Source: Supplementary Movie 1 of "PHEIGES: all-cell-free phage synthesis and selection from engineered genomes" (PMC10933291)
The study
The authors assemble genomes of the bacteriophage T7 from PCR fragments in the test tube, express them in an E. coli cell-free transcription-translation mix to make phages, and test the engineered phages on bacterial hosts.

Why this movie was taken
It is part of the check on phages built to carry an added reporter gene. E. coli B cells (the natural host of T7) were placed with T7-mC-gp10, a T7 phage with an mCherry cassette (T7 promoter, strong ribosome binding site, mCherry, T7 terminator) inserted downstream of gene 10, the capsid protein gene. Grey is the transmitted-light image of the cells; red is mCherry fluorescence, which reports expression of the inserted gene. Single panel. About 2 µl of cells and 2 µl of phage lysate (about 10^5 PFU/ml) were put on a 2% agar pad, left 15 min at 37 °C, then filmed at 37 °C with a 40x objective on an epifluorescence microscope, one image every 2 min according to the methods. No clock or scale bar is visible in the first and last frames.

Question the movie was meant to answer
What happens to the bacteria over time in the presence of this phage, and does red signal appear, and if so when and in which cells?

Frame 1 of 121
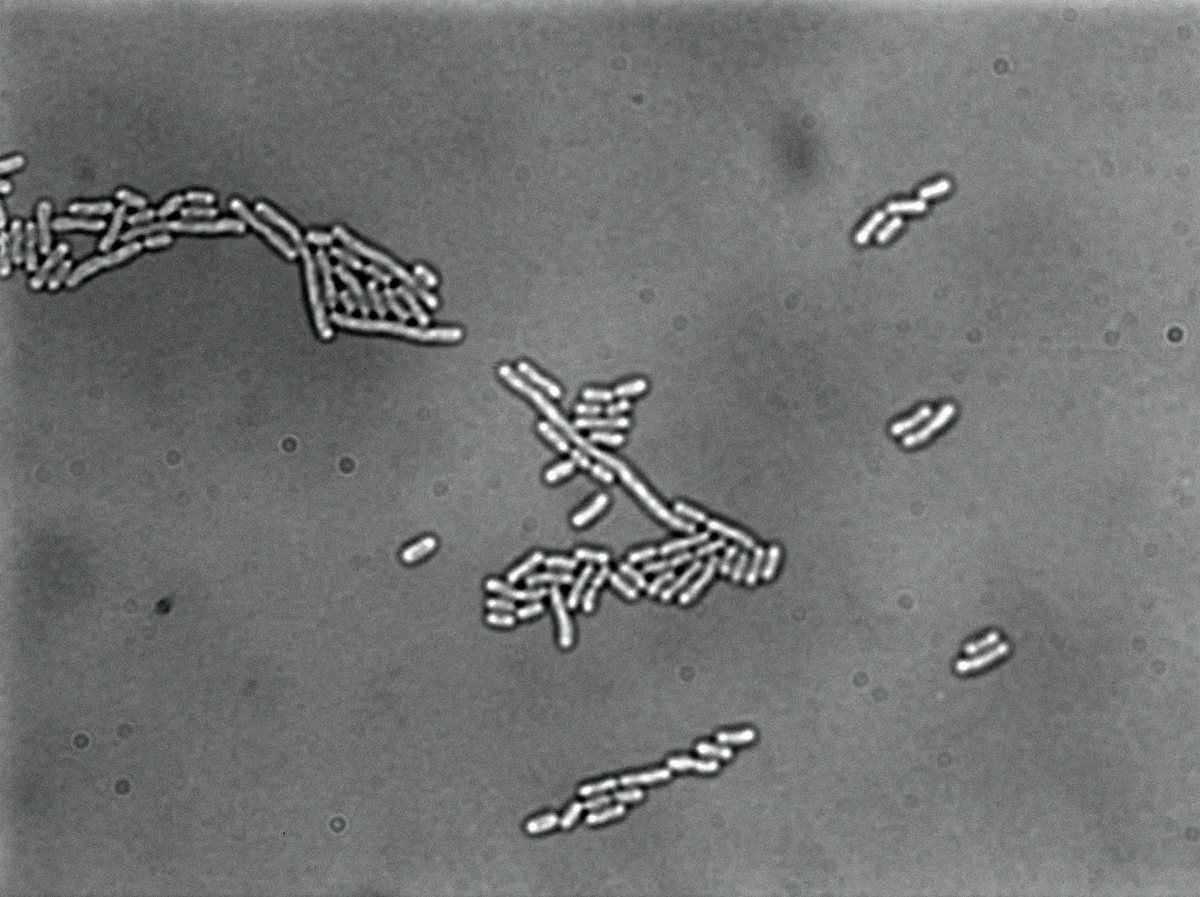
The system is a scatter of E. coli B groups on an agar pad, sharing its surface with a lytic virus. T7 binds lipopolysaccharide on the cell surface and injects its DNA, whose early genes are read by the host's RNA polymerase. One of them encodes T7 RNA polymerase, which then transcribes the middle and late phage genes while the phage shuts down host transcription and breaks down the chromosome for nucleotides. In well-fed cells at 37 °C, wild-type T7 lyses E. coli BL21, a B-strain derivative, about 15 minutes after infection (PMC8365609). Here mCherry has its own T7 promoter just after the capsid gene, so its signal should mark cells in late infection, delayed by the time the protein needs to mature; lysis may cut that window short.

Cells and phages have already shared the pad for about 15 minutes, so some infections may be under way. Yet the bacteria look healthy and uninfected, or too early in infection to tell: every rod is intact and sharply bounded, and none shows mCherry. Pairs and side-by-side packs suggest recent division, although settling could also have grouped cells, and several long rods or unseparated chains run through the larger clusters. The inoculum carried only about 200 infectious phages, so probably few cells were hit at first. The test is whether growth gives way to spreading infection.

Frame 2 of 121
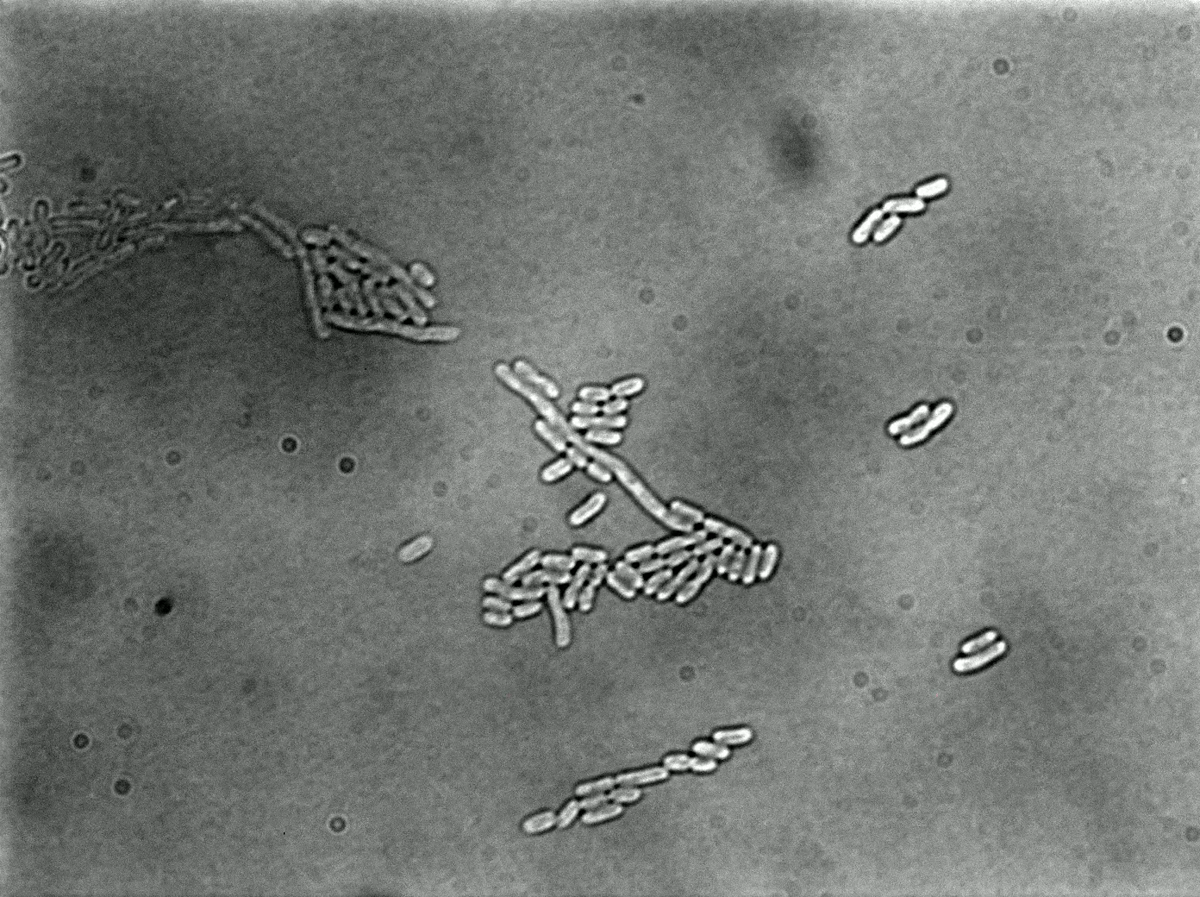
The bacteria show no clear step toward growth or death over this interval, nominally two minutes. The cells in the cluster at the left edge turn from bright rods into faint outlines, which might suggest lysis, but they keep their positions, lengths and arrangement. The loss of contrast also grades smoothly across the field, strongest at that edge, milder in the central cluster and slight in the small groups farthest away. A tilted or settling pad shifting focus explains this better than many neighbours emptying together, since lysis spreading from a few infected cells should be patchy and leave burst or collapsed rods.

No cell shows mCherry, so there is still no sign of late T7 gene expression. Early infection would be invisible here: phage DNA could already have entered some cells without changing their shape. Dividing E. coli would lengthen by only several percent in this time, too little to judge through the focus change. The left cluster's fate stays open until its contrast returns or its outlines break up.

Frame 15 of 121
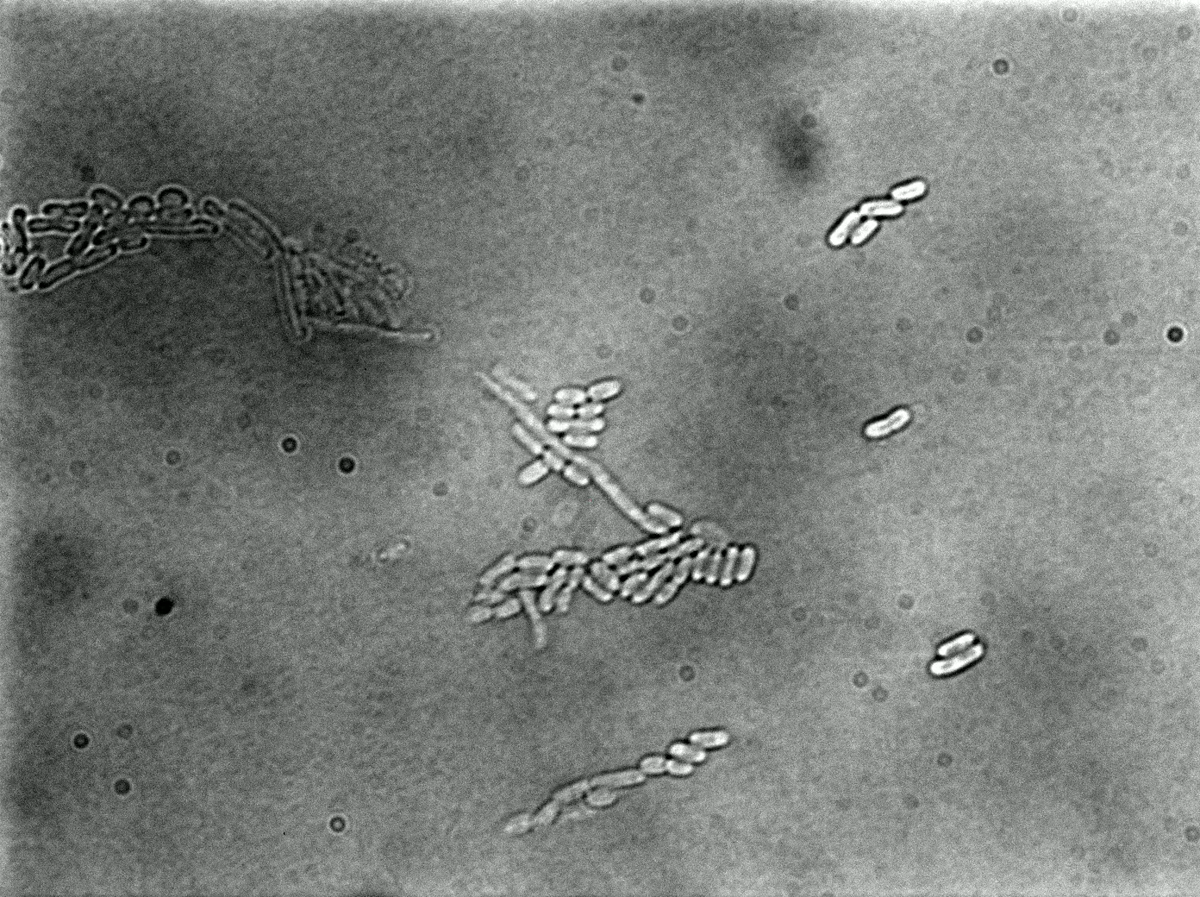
The first cells now appear to be lysing, one by one. In the middle of the three small groups on the right, one rod of the pair vanishes between frames 10 and 11 while its partner stays bright. A single rod beside the central cluster fades to a pale smear between frames 13 and 14, and a rod lying on the central pack's right end swells and pales at frame 15. Focus cannot explain such cell-by-cell loss. Phage lysis probably can: holin and endolysin would open the envelope, emptying the cytoplasm that gave the rod its contrast.

The left cluster shows a gentler change. As its outlines regain contrast, proving those cells had not burst, one short rod on its upper edge bulges into a dome at frame 14 and a neighbour follows at 14-15. Endolysin has probably cut their walls while the membranes hold. Granular remnants also appear on the outer side of the adjoining block, probably from lysis, while the isolated rod fades to a speckled streak that could be defocus.

Survivors scarcely elongate over a nominal 28 minutes. Infection may have stopped growth, or the pad may lack nutrients. No mCherry precedes these losses, so cells may lyse before enough of it matures, or the signal may be below detection.

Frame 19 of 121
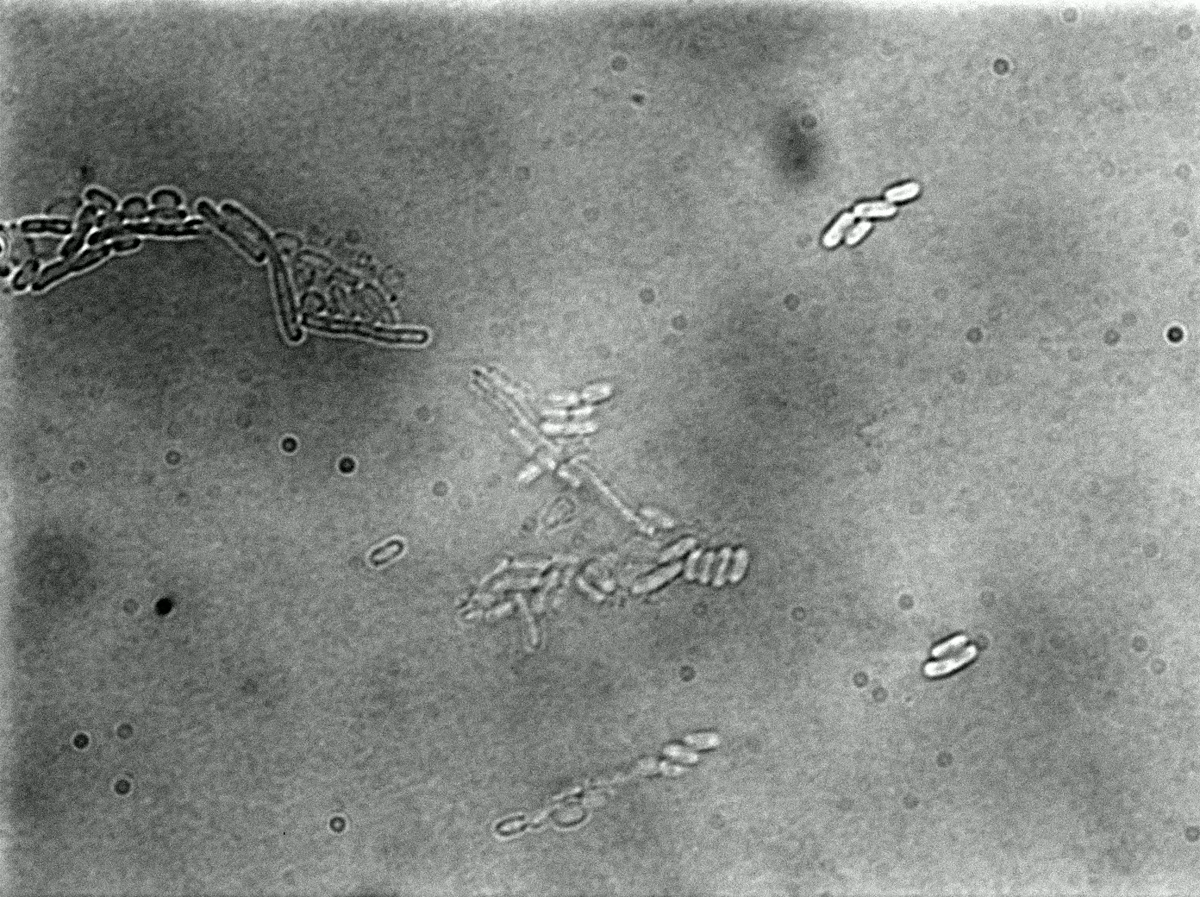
Lysis is now spreading through the packed groups, and some cells show its mechanics. At the top of the left cluster, one rod swells into an oval over about two frames, then fades to a faint arc at frame 19 while its neighbours stay sharp. Phage endolysin has probably cut the peptidoglycan, letting turgor round the cell before the envelope fails. In the lower chain, one side rod likewise turns into a pale round body by frame 16. The central pack loses several short rods from its middle around frames 17-19, and the remaining rod of the middle right-hand pair pales at 18 and is gone by 19.

The two cells that domed earlier on the left cluster's upper edge keep that shape throughout, so rounding need not lead straight to bursting. The isolated rod returns as a complete outline, so its fading was only focus. In the adjoining block, cell contours stay too faint to separate empty envelopes from defocused rods, although granules persist on its outer side.

Patchy loss within packs fits phage released by one cell reaching neighbours, though staggered first infections could look similar. The upper-right group and lower-right pair remain intact. No mCherry is visible even in swelling cells, so the reporter still lags lysis or stays undetectable.

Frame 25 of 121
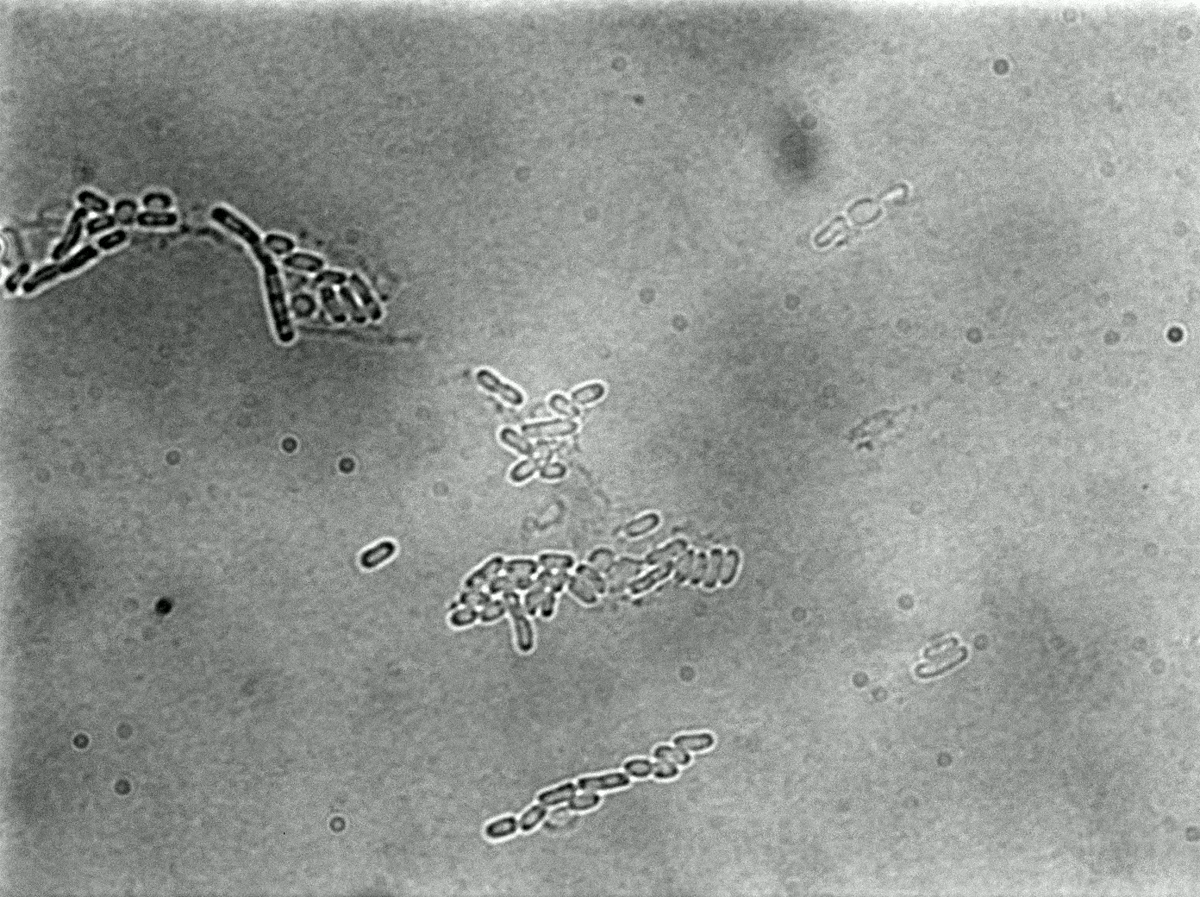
Phage-driven lysis continues cell by cell, and the long rods are conspicuous among its victims. The long rod below the left block collapses between frames 19 and 20, leaving a thin trail, and the central cluster's long rod is gone one frame later. In the left cluster, adjacent long rods bulge into ovals at frame 23 and are gone by 24, opening a debris-strewn gap beside intact cells. This brief bulge again fits endolysin weakening the wall until turgor bursts it. The cells that domed on the same cluster's upper edge about twenty minutes ago are still closed, so the interval between rounding and bursting varies widely. Longer cells may simply offer phages more surface, but that is a guess.

The upper-right group loses one rod by frame 21, and another rounds up at frame 25, perhaps close to lysis. A focus jump at frame 24 sharpens the survivors: the adjoining block still holds three parallel rods, a round cell and several others, and the central pack has pale rounded bodies where rods are missing. The near-synchronous dimming of the right-hand groups is mostly focus. No mCherry is detectable, even in bulging cells.

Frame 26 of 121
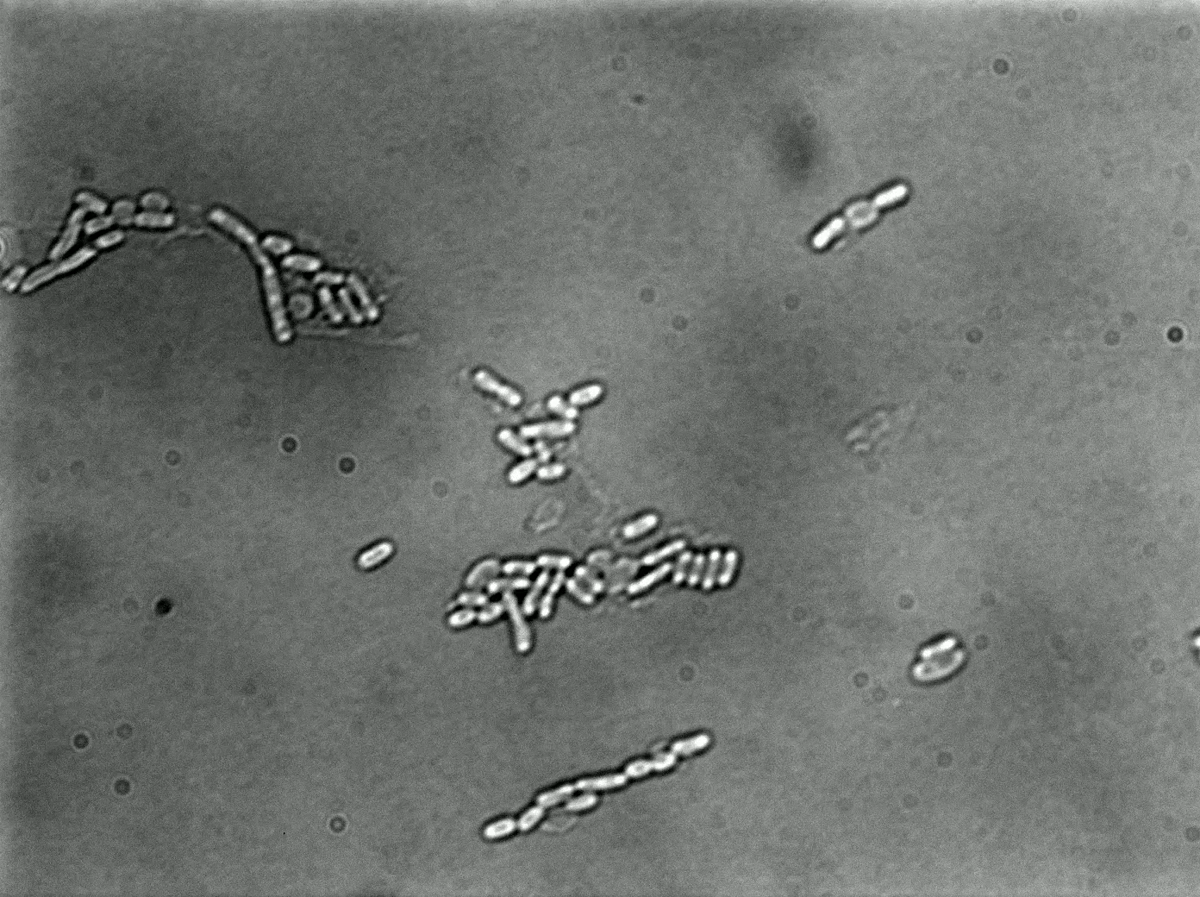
Another cell has lost its rod shape: in the lower-right pair, the longer rod swells into a broad, pale oval within one interval, while its slim neighbour stays bright. T7 endolysin has probably cut enough peptidoglycan for turgor to round the cell, with the envelope still holding something in.

Focus has shifted again and reversed the contrast of every cell, but it gives a useful comparison. Intact rods are now bright, while the rounded cells beside them (two in the left cluster, one in the adjoining block, the middle cell of the upper-right group) are greyer. That suggests their cytoplasm is diluted or leaking, although a round cell could also focus light differently. Several were already round in the last frame, so rounding can outlast one frame and is not always an immediate burst.

The bright end rods of the upper-right group confirm that their dimming was focus. mCherry remains undetectable, even in rounded cells.

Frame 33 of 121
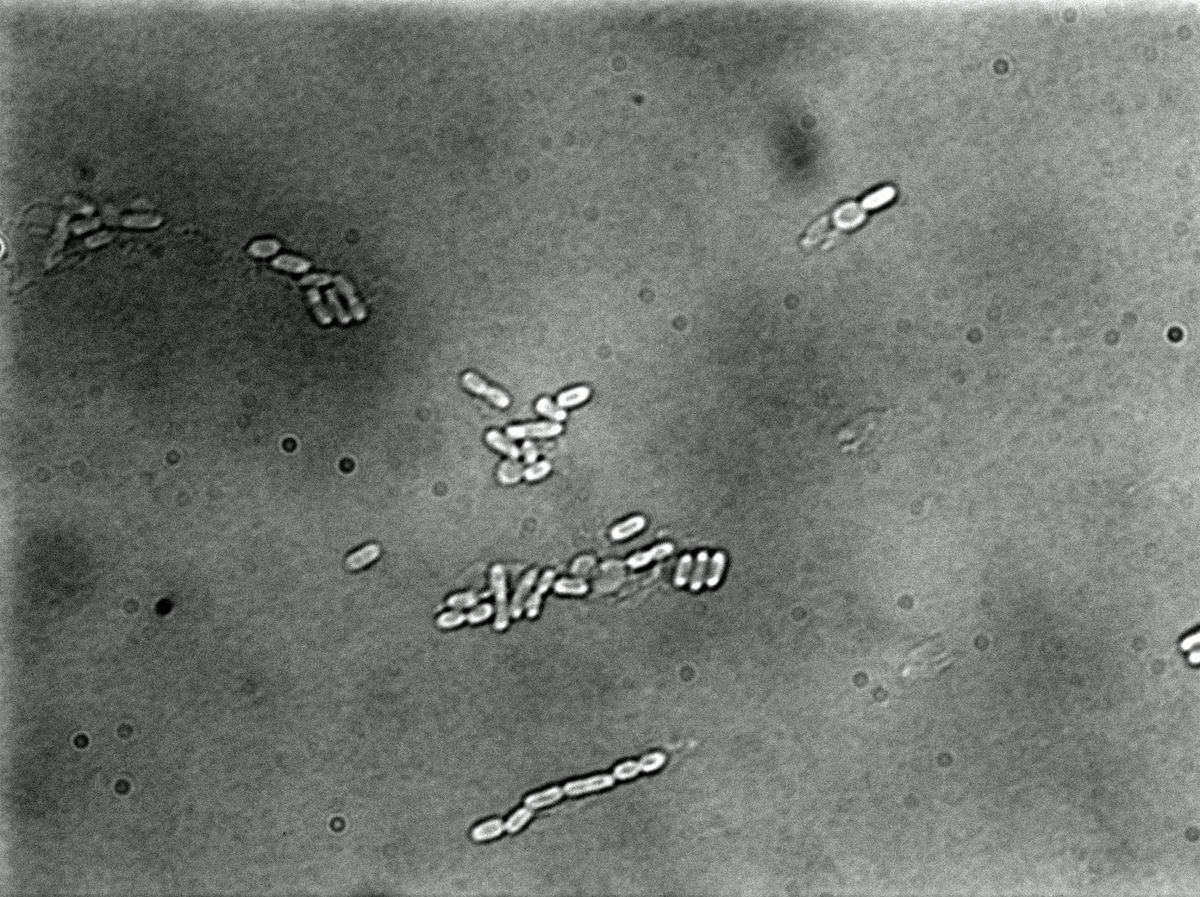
Phage lysis continues as separate bursts, now removing whole small groups. In the adjoining block, the two long rods are gone between frames 27 and 28, and the round cell beside them fades over the next frame. They pale while still straight at frame 27, though focus dims that side too, so any bulging stage was brief or hidden. In the lower-right pair, the swollen cell bursts by frame 27 and its slim neighbour by frame 30, leaving streaky remnants. If frames are two minutes apart, that gap is shorter than a typical T7 cycle, so the neighbour was probably infected before its partner burst.

Elsewhere, one end rod of the upper-right group collapses to a ghost by frame 30, the lower chain loses its end cell at 31 and a side cell at 33, and the central pack thins steadily. One of its long rods swells at frame 28 and is gone at 29, a fast version of the same sequence. A rod in the upper central cluster rounds up at frame 32. By contrast, the upper-right round cell and the left cluster's rounded cells persist throughout; perhaps their walls are cut but their membranes still hold. Survivors show no clear elongation, and mCherry remains undetectable.

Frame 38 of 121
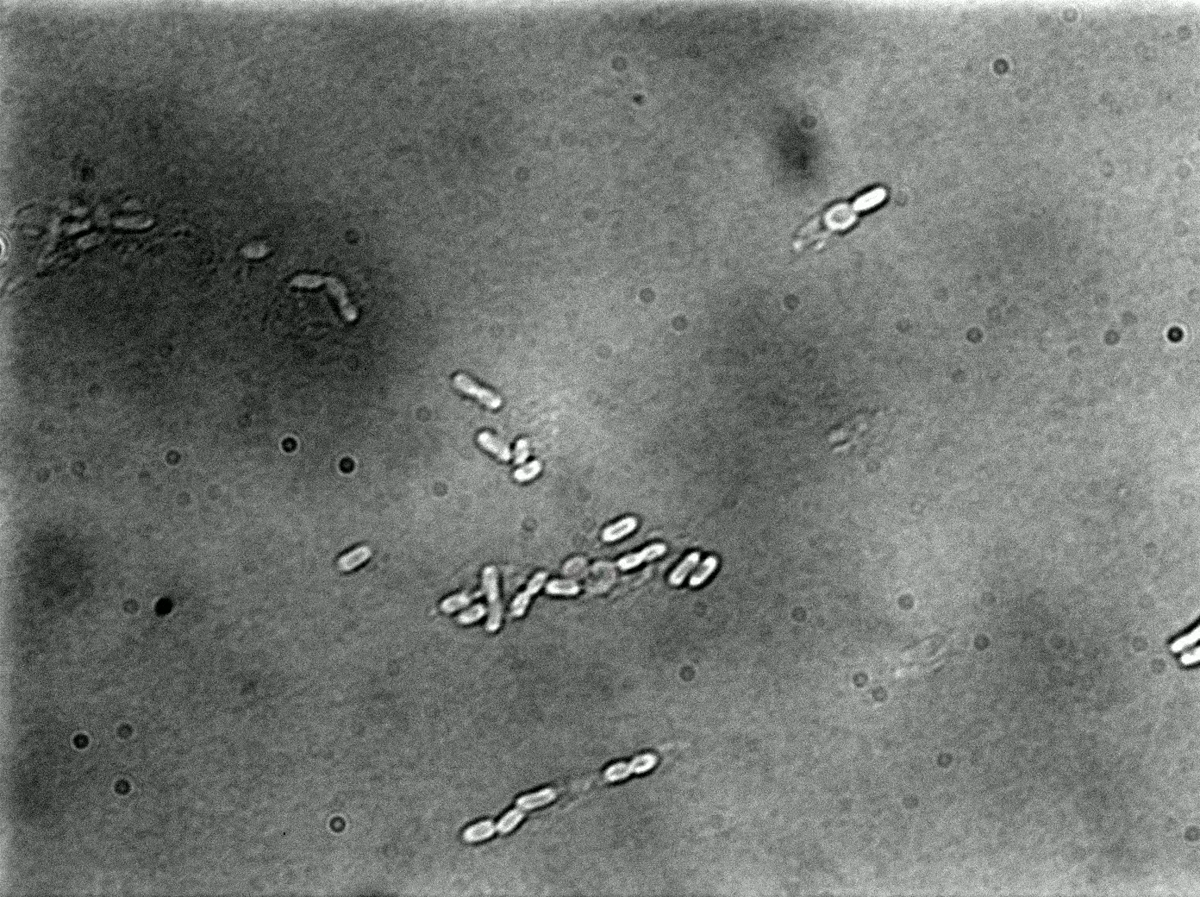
Lysis is spreading through every large group, and roughly ten cells disappear in a nominal ten minutes. In the adjoining block, the innermost of three parallel rods is gone by frame 35, a plump rod above them by 37 and the middle parallel rod by 38. These gaps are shorter than a typical T7 cycle, so the neighbours were probably infected at around the same time and burst at slightly different moments, rather than each infecting the next. Fine granules around this block are probably envelope fragments and spilled cytoplasm.

The upper central cluster loses two cells by frame 35, then a long rod and the rounded cell together at frame 38. The lower chain loses its middle rod, leaving a gap between intact rods.

The first trace of mCherry appears at frames 37-38, as faint specks inside two pale rounded cells of the central pack. These cells had been round and closed for more than twenty minutes, so late T7 genes were probably read there and the lysis delay gave the protein time to mature; in other E. coli strains mCherry needs about an hour or more (PMC3796512). Their low transmitted contrast may also make a weak signal easier to see. Cells that burst as straight rods still show none, so their lysis probably outpaces visible reporter build-up.

